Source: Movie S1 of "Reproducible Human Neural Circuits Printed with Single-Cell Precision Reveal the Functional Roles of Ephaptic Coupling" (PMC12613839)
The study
The authors build small circuits from a defined number of human stem cell-derived neurons, held in PDMS microscaffolds on multielectrode arrays, to record and stimulate their electrical activity.

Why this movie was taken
It documents the seeding method. A glass micropipette on a micromanipulator, connected to a microinjector, is used to handle individual neurons under a cell culture microscope. Neurons are suspended outside a PDMS frame surrounding the scaffold; the microwells are inside it. The cells are probably iNGN neurons (human iPSCs induced with neurogenin-1 and -2), 5-6 days after induction; the movie's exact line is not stated. Transmitted light, no fluorescent marker. Black dots are recording electrodes and dark lines their leads; large circles are microwells (100 µm across), joined by microchannels; the layout appears to be the directional four-neuron design with stomach-shaped reservoirs. Rat astrocytes were usually seeded beforehand. Frames shown are labelled 3x, apparently playback speed; no clock or scale bar is visible in them.

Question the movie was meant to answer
How does the micropipette handle single cells, and where do the cells end up relative to the microwells?

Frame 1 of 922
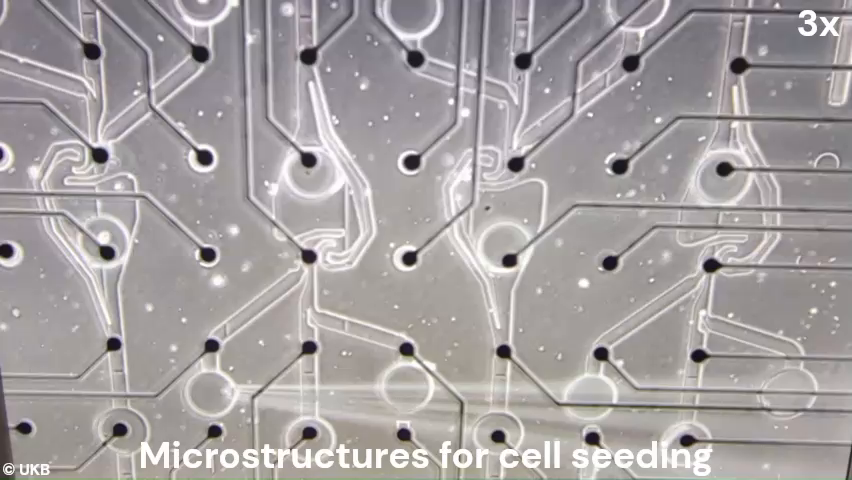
The system is a scaffold waiting for neurons, built so that a known number of human cells can wire into a circuit whose every connection passes near an electrode. Each soma is meant to sit in a round microwell; in related scaffolds the channels are about 4 µm high, too low for a soma but open to axons [PMC10213452]. Axons tend to follow edges and avoid sharp turns [PMC11497309], so the curved, stomach-shaped reservoirs and hooked side channels seen here probably steer them onward to the next neuron and turn back those growing the wrong way; a similar design guided about 90% of human induced axons correctly [PMC8963377]. An electrode beneath a channel or well can then record or stimulate that cell's spikes.

Young induced neurons have left the cell cycle or are about to, so the number delivered should set the circuit's size. They must be moved without tearing the membrane and before long neurites anchor them. The movie tests whether suction and ejection through a pipette can do this.

At this moment one reservoir well already holds a small, phase-bright round body beside its electrode. It could be a cell seeded earlier or a stray astrocyte, but debris cannot be excluded. The other wells in view show no rounded soma, and no neurites are resolved in the channels. Small bright specks lie scattered over the scaffold; they could be debris or stray cells, and any flattened astrocytes cannot be identified. A blurred, tapering streak beside one empty lower well is probably the micropipette, held above the focal plane.

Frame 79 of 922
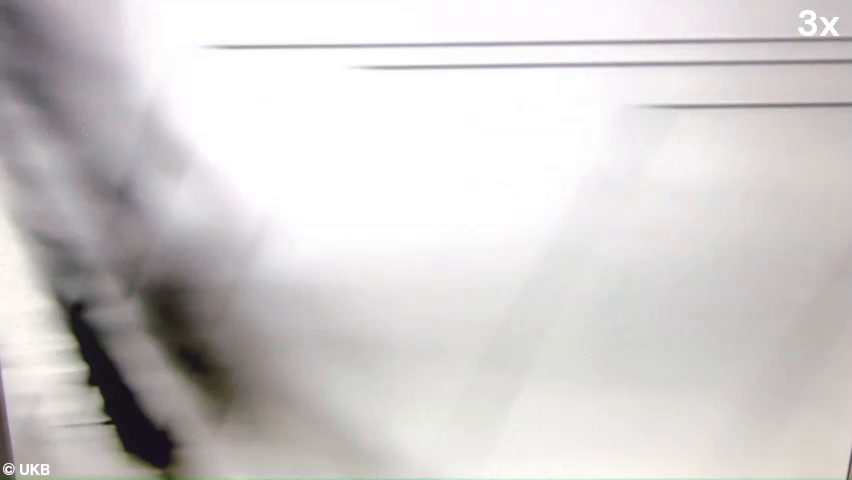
No neuron is delivered in this interval: the pipette withdraws from beside a lower well, that well stays empty, and the view then moves off the scaffold. The bright specks hold their positions as the pipette leaves, so they have settled or stuck and are not free-floating cells stirred by the flow.

The phase-bright round body in the reservoir well also stays in place until the view moves. At about a quarter of the well's width it has the size of a rounded cell, perhaps already seeded or a stray astrocyte, but debris cannot be excluded.

The thick, blurred dark edge now in view is probably the PDMS frame around the scaffold, with electrode leads running on beneath it. The wall matters because neurons sink and attach wherever they land. Keeping the suspension outside should stop cells drifting into wells, so that only cells carried across count toward the circuit.

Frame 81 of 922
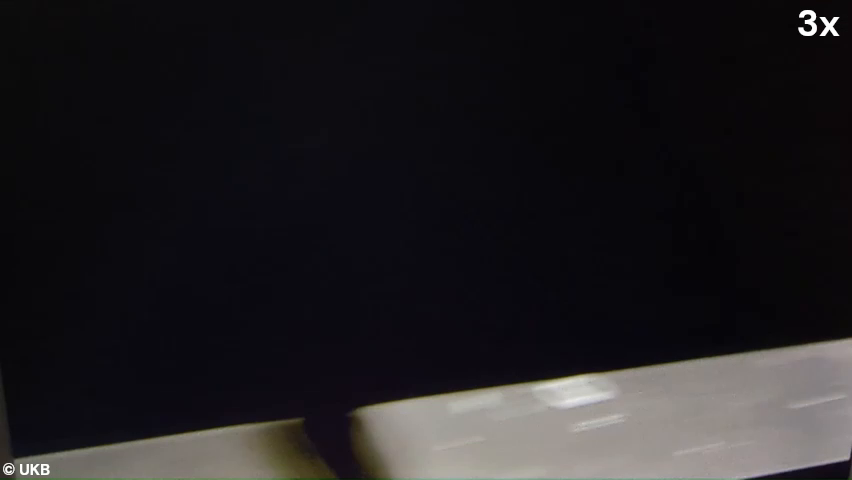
The neurons show no readable behaviour here, because the view passes within two frames to a mostly opaque scene. The dark expanse has a straight, sharp edge and blocks light evenly, which fits a metal film on the array better than a thick, transparent PDMS wall. A short, blurred bar with soft fringes crosses the lit strip beside it. This resembles the thick edge seen just before and is more likely part of the PDMS frame.

In the same narrow strip, several bright objects are drawn into parallel streaks running nearly along the dark edge. Their shared direction fits stage or camera movement, not cells crawling, which would be far too slow to smear within one exposure. They could be neurons, but blur hides any rounded soma, and which side of the frame they lie on is uncertain, so debris remains possible.

If this is the way to the cell pool, the pipette has yet to pick up a neuron: no tip, capture or release can be identified in this interval.

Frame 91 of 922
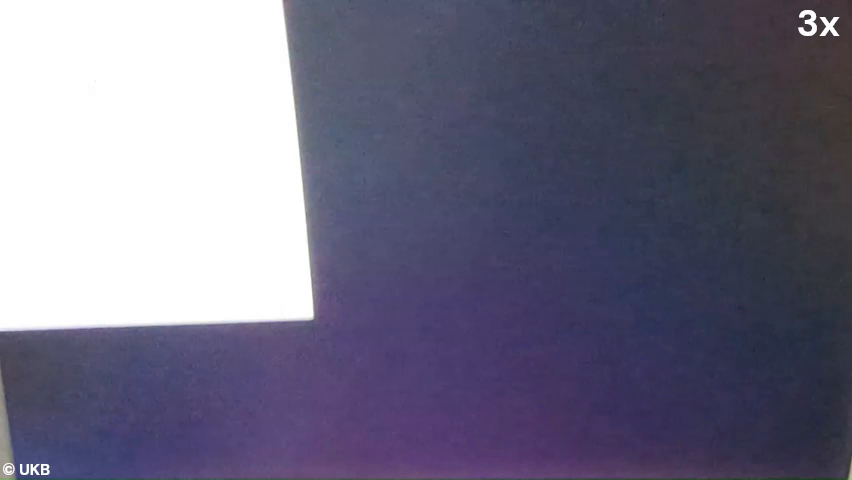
No neuron can be followed here, because the search for cells is still crossing a region where light barely passes. The dark area's edge slides away over successive frames and a square corner then enters, so the stage is moving continuously and the darkness is not an edit or a loss of illumination.

An expanse this uniformly opaque, with straight edges and a square corner, is probably metal film on the array, perhaps a large reference electrode. Such an electrode would give the neurons' small extracellular spikes a stable potential to be measured against.

Any neurons over the metal would be hidden, and the clear area beyond is overexposed, probably as the camera adapts to the dark, so its blankness does not mean it lacks cells. One faint speck there cannot be identified. Neither the pipette nor a capture is visible.

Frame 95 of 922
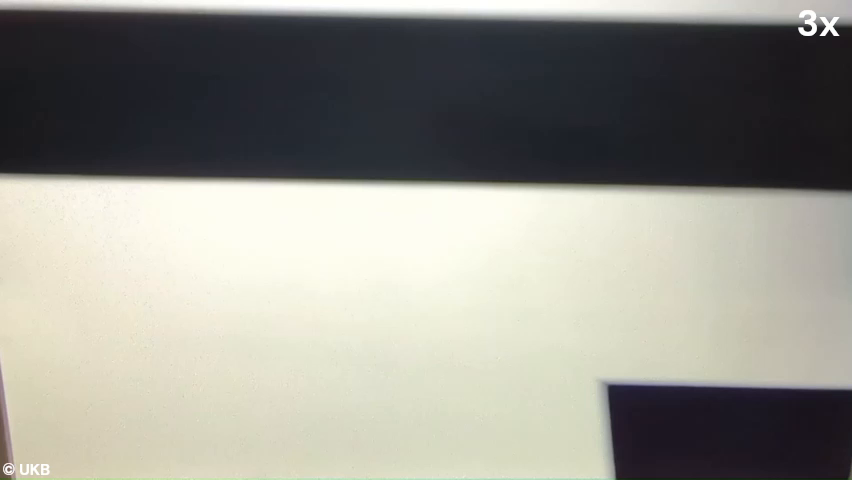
No neuron can be made out yet, and whether cells lie on the ground now crossing the view cannot be judged. The opaque expanse ends in straight edges and a sharp corner as it slides away, which supports patterned metal, probably the reference electrode.

As the exposure recovers, the clear surface beside it shows only fine specks and no rounded somata. This is not evidence that cells are absent: the strip is still close to saturation, the stage is moving fast and the surface may be out of focus, any of which would hide small, transparent neurons.

A second dark band now crosses the view beyond the clear strip. It could be the wall of the PDMS frame, which would put the neuron suspension on its far side, or another metal track; its even darkness and fairly straight edges favour metal but do not settle it. The pipette is not visible, and no cell is captured or released.

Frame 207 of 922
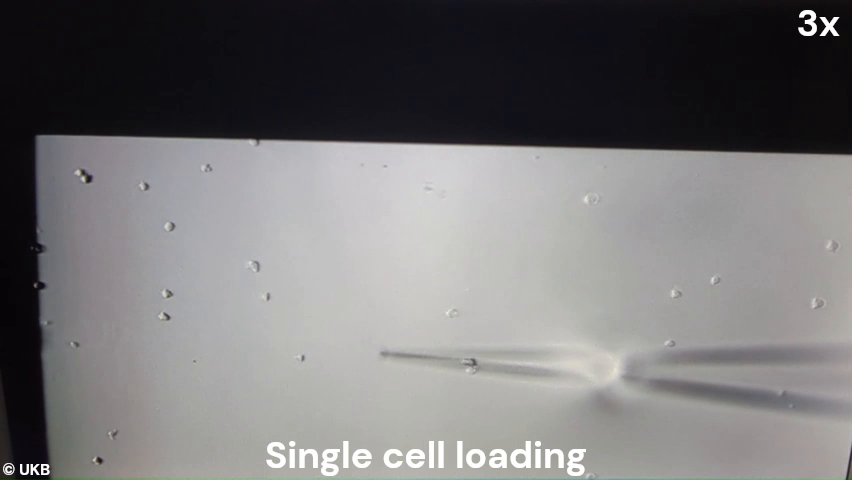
The pipette has reached the cell pool and comes down among dissociated neurons that have sunk and are lying still, a state that lets one cell be chosen. About two dozen small, rounded bodies, each bright on one side and dark on the other, are scattered over the clear surface, mostly singly with a few pairs or clumps. No neurites are resolved; dissociation normally shears or retracts them, leaving somata that detach more easily.

Once the stage stops, the cells keep their places as two blurred pipette walls converge and sharpen into a fine tip. The descent therefore makes no flow strong enough to shift them, but stillness alone cannot separate settling from weak adhesion. The shaft now overlaps a small cluster and the tip lies past it, pointing at an isolated single cell; no cell has been drawn in.

Cells lie on both sides of the dark band, and its edges are sharp, so it is probably metal on the array and not the PDMS wall holding the suspension apart.

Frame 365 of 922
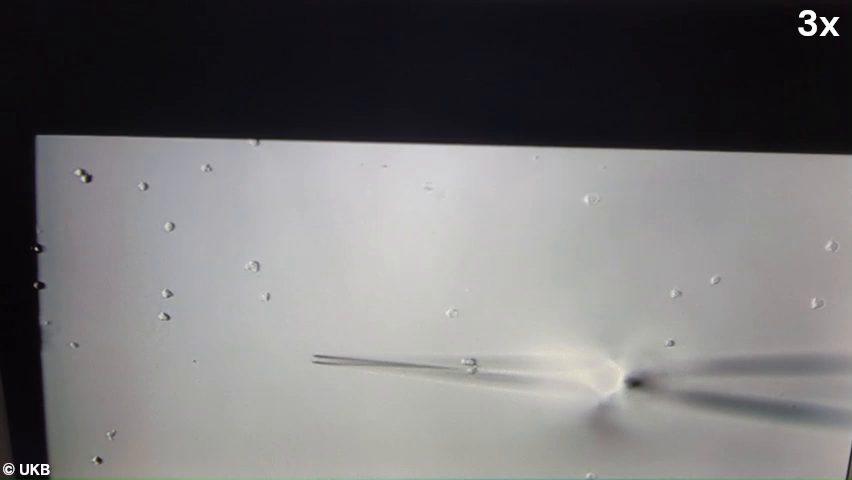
One neuron is captured whole, leaving its neighbours undisturbed. The open tip creeps up to a small, isolated round cell, which does not move toward it until the glass touches, so suction is negligible even a few micrometres ahead of the mouth. Around frame 257 the cell sits half inside the opening; by 269-275 the whole soma lies within the mouth, and at 277 it is faintly visible further up the bore before the tapering walls hide it. This stepwise entry fits gentle, controlled suction acting on a cell that nearly plugs the tip.

The bore is about as wide as the cell, which favours taking one at a time. Taking the whole soma into the glass also matters for the journey: in other work, wholly aspirated cells are shielded from outside flow, whereas cells held partly outside a narrow tip are sometimes lost [PMC2958835].

The tip then waits, almost unmoving, and draws back at the end to show bare surface. No tether or remnant is left, so adhesion was probably weak, as expected before new neurites and contacts form. Nearby cells, including the cluster beneath the shaft, stay put. Whether the captured cell's membrane stayed intact cannot be judged.

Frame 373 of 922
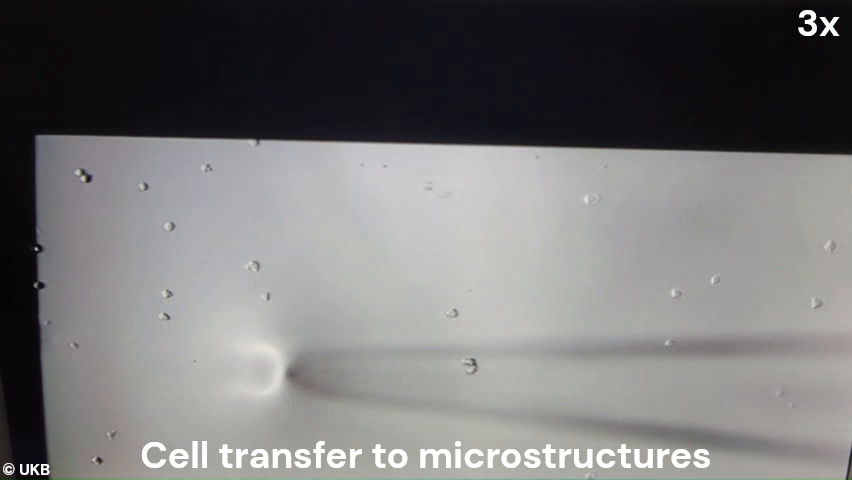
The captured neuron is now being lifted away from its neighbours inside the glass, as the movie's caption, "Cell transfer to microstructures", indicates. The pipette's fine tip goes out of focus within a few frames while the settled cells stay sharp, so the glass is rising off the surface. No cell reappears at the pick-up site, so none was visibly dropped back there, although the soma can no longer be seen inside the bore.

The small cluster that lay beneath the shaft remains in place and its cells still look rounded, so the glass neither dragged nor visibly damaged them. The other neurons near the tip also hold their positions, suggesting that withdrawal creates little flow at the surface.

While carried, a neuron would have no surface to grow on. A short trip probably matters because it could otherwise stick to the glass, making release harder. Its viability cannot be judged here.

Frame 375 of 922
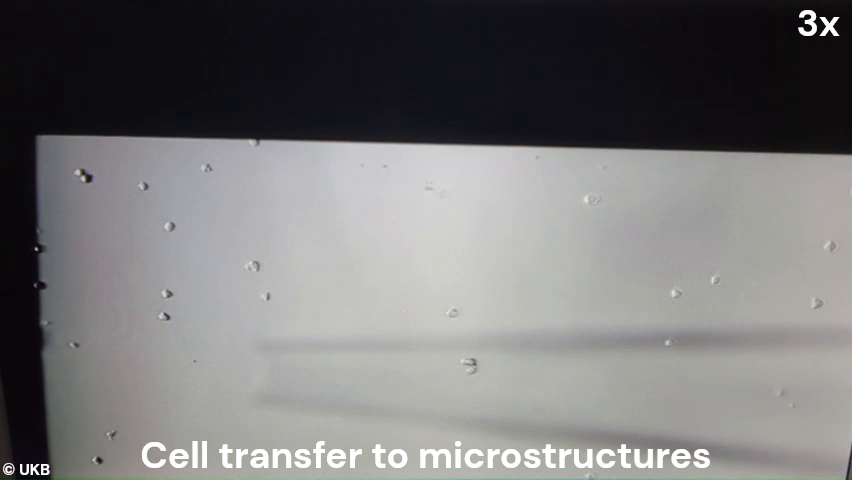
The presumed captured neuron is still being carried up off the surface, and the cells left behind do not respond. Within two frames the pipette's tip spreads from a compact, refracting point into two faint, widely separated bands, so the glass has climbed well above the plane of the settled cells. Any soma in the bore would be equally out of focus, so retention cannot be checked here.

The defocused glass now hides little of the surface, and the pick-up site still holds no rounded cell, which strengthens the case that the neuron was removed and not left beneath the tip. A tiny dark speck nearby was already there and is too small to be a dropped soma. The two neighbours closest to the tip do not shift even during this fast lift, so its wake is too weak at the surface to dislodge cells that are probably only lightly attached. The height presumably lets the cell clear the PDMS frame on its way to the wells.

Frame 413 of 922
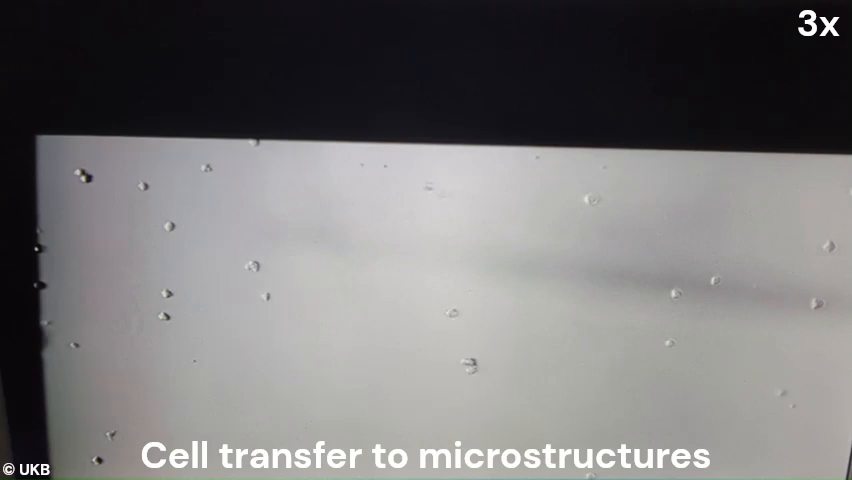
The presumed captured neuron is still in the lifting stage, and its sideways trip to the scaffold has not begun: the settled neurons and the metal edge keep their places, so the stage is still. The pipette's two walls lose their outlines and give way to one faint, broad shadow that shifts across the field, so the glass is far above the cells and probably still being repositioned.

The pick-up site stays bare and no new soma appears, but this is only weak evidence that the cell is still inside. Single cells in medium typically sink at only micrometres per second, so one that slipped out at this height would probably not have reached the surface yet. Retention rests on holding pressure in the pipette, which cannot be seen here.

The remaining neurons look unchanged, still rounded and without resolvable neurites, and so remain available for later pick-ups.

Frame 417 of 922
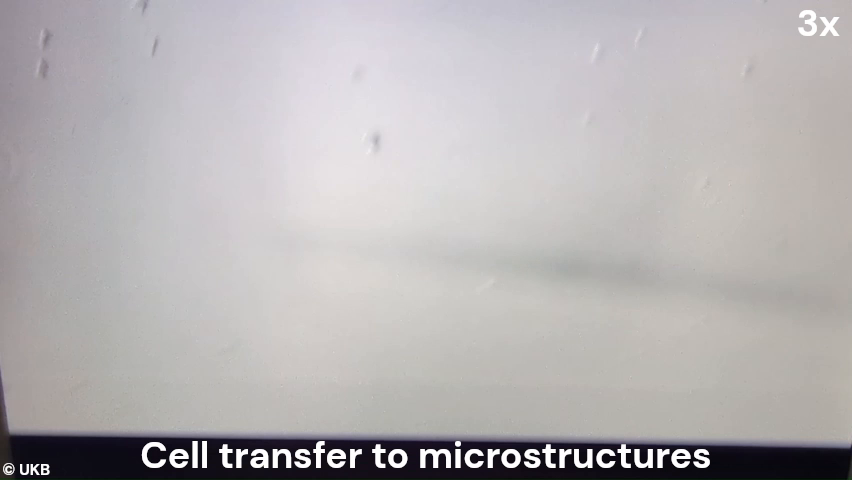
The presumed captured neuron now begins its journey from the cell pool, apparently by staying put while the array moves beneath it. The pipette's faint shadow keeps almost the same place in the view, whereas the settled neurons smear into near-parallel streaks and the metal edge above them slides away, which fits stage movement better than a moving pipette. This probably spares the suspended cell the jolts of moving the glass, leaving drag from the surrounding medium as the main disturbance.

The neurons left behind, including the central clump, several singles and the close pair, keep their relative arrangement as they shift together. They therefore travel with the surface and are not swept off by the sudden start, so gravity and perhaps weak adhesion are enough to hold them. Blur hides their shape and any neurites.

Another dark edge comes into view, but no microwell yet, and whether the neuron is still in the bore remains unseen.

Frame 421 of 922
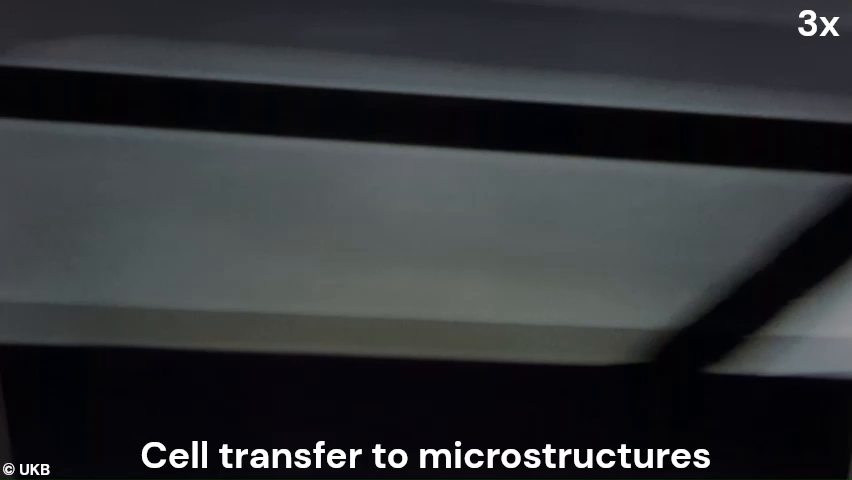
The captured neuron is now probably crossing the barrier between the cell pool and the scaffold, although neither it nor the pipette can be made out. The settled neurons leave the view within two frames, replaced by opaque bands with fairly straight, crisp edges, probably metal tracks on the array. A broad, soft-edged shade then spreads over the clear ground between them, and on its far side a thick, blurred dark bar runs obliquely from one metal band to another. Both soft outlines suggest something tall and out of focus above the surface. The shade is most likely the width of the PDMS frame and the oblique bar its inner edge, bending light away; the bar resembles the thick edge crossed on the way out. A passing shadow from the pipette holder or a camera exposure change could contribute to the dimness.

If this is the wall, it explains the high lift: a cell carried near the surface would have struck it. The same barrier would keep uncounted neurons out of the wells. No somata are resolved in the shaded strip, but dimness and motion blur prevent calling it cell-free. No microwell is visible yet.

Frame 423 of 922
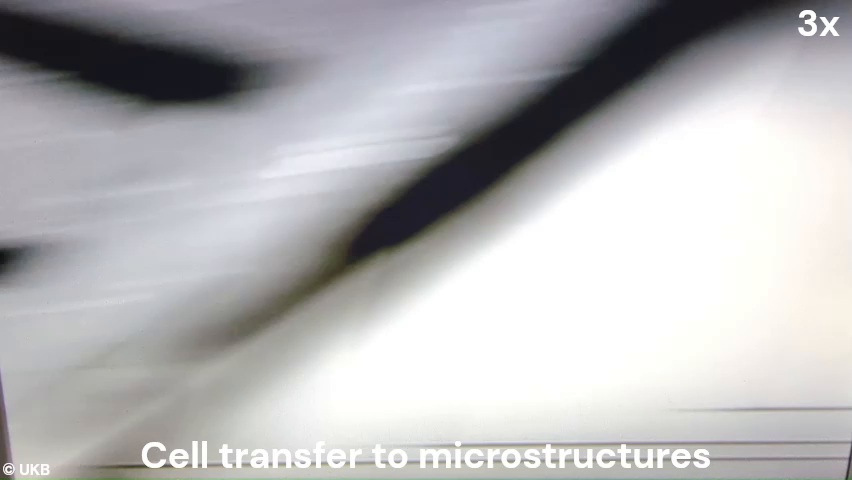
The presumed captured neuron is probably now reaching the inner edge of the PDMS frame and leaving the uncounted cell pool behind. The thick, blurred dark edge seen on the way out returns, and it divides streaked, greyer ground from a clear, brightly lit side. This fits a tall wall edge bending light out of the lens and strengthens the earlier reading of a barrier here.

Fine parallel lines appear on the clear side. They are probably electrode leads running toward the scaffold, staying sharp because they lie almost along the direction of travel, although smeared specks could look similar. The nearby streaks run in roughly that direction, so the stage is still moving fast.

No soma is resolved on either side, but motion blur and overexposure could hide cells. Neither pipette nor microwell can be identified, so retention of the neuron remains untested until release.

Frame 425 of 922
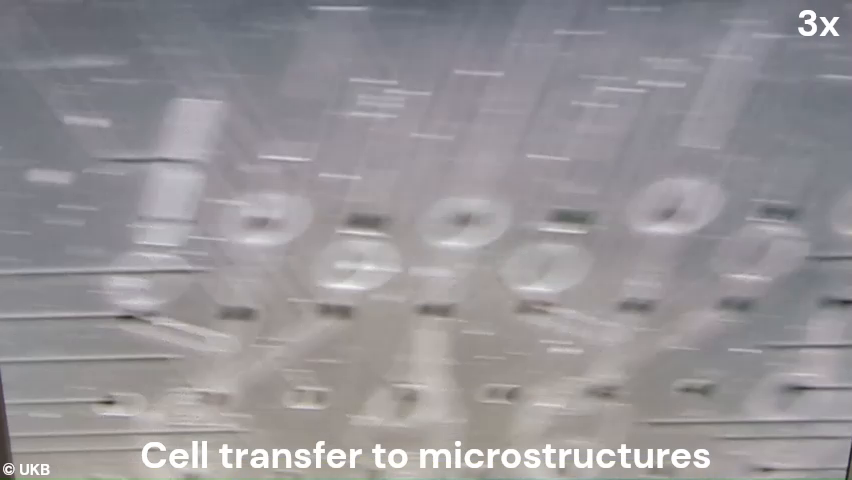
The presumed captured neuron has now probably been brought over the scaffold, into the compartment where any cell released can be counted toward a circuit. Microwells, channels and electrodes fill the view just after the thick dark edge, so that edge does border the scaffold side, which strengthens its reading as the PDMS frame. The fine parallel lines seen before now run toward the electrodes, supporting their identification as leads.

Wells, electrodes and bright specks are all smeared in the same direction and by similar lengths. The specks therefore travel with the scaffold, as settled or attached material would, and show no sign of being washed about by this fast move. Some could be stray cells or astrocytes.

Bright streaks also cross some wells, but many lie along the rims, where wall edges would smear this way, so they cannot be counted as somata. The pipette is not resolved, no well has visibly received a neuron, and retention remains untested.

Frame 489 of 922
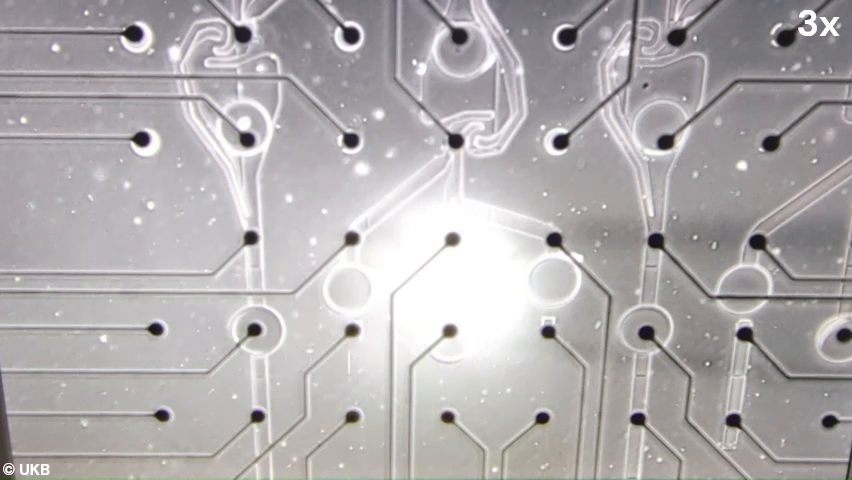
The presumed captured neuron has arrived over the scaffold but has not visibly been released. The array slows and stops, and two soft, dark bands then shift slightly across the still wells. They are probably the pipette's walls far out of focus, which would put the cell well above the PDMS and still to be lowered.

Before the central glare appears, the central well and the two flanking it hold no rounded soma, so they give a useful baseline for a delivery. A reservoir well still contains a phase-bright round body beside its electrode, probably the one noted earlier; it survived the fast move in place, which fits a settled or attached cell, though debris remains possible. The scattered specks likewise keep their positions.

The glare is too large and saturated to be a cell. It may be light redirected by the pipette or a change in illumination, and it now hides most of the central well.

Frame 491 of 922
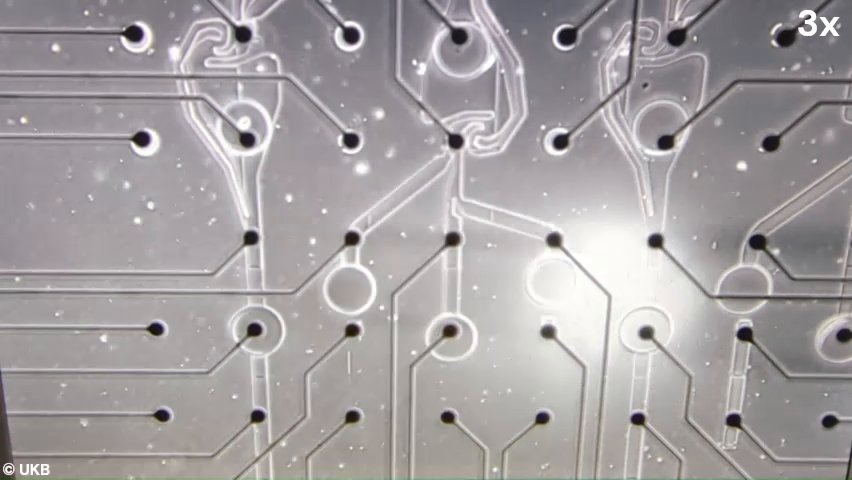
The presumed captured neuron has still not been released. The central well, hidden by glare a moment ago, is visible again and holds only its electrode and lead, with no rounded soma, so nothing was visibly dropped there.

The glare has jumped sideways to the ground between two neighbouring wells while the scaffold, electrodes and settled specks stay still. This favours light bent by the pipette, or by the liquid surface around it, as the glass is repositioned high overhead; a uniform lamp or exposure change would not travel this way. The cell, if still in the bore, is therefore probably still being steered toward a target, and no tip is in focus to show which well that is.

The wells nearest the glare show no obvious soma, but they are too washed out to exclude a faint one. The phase-bright body in the reservoir well remains beside its electrode, so this repositioning causes no flow that visibly disturbs it.

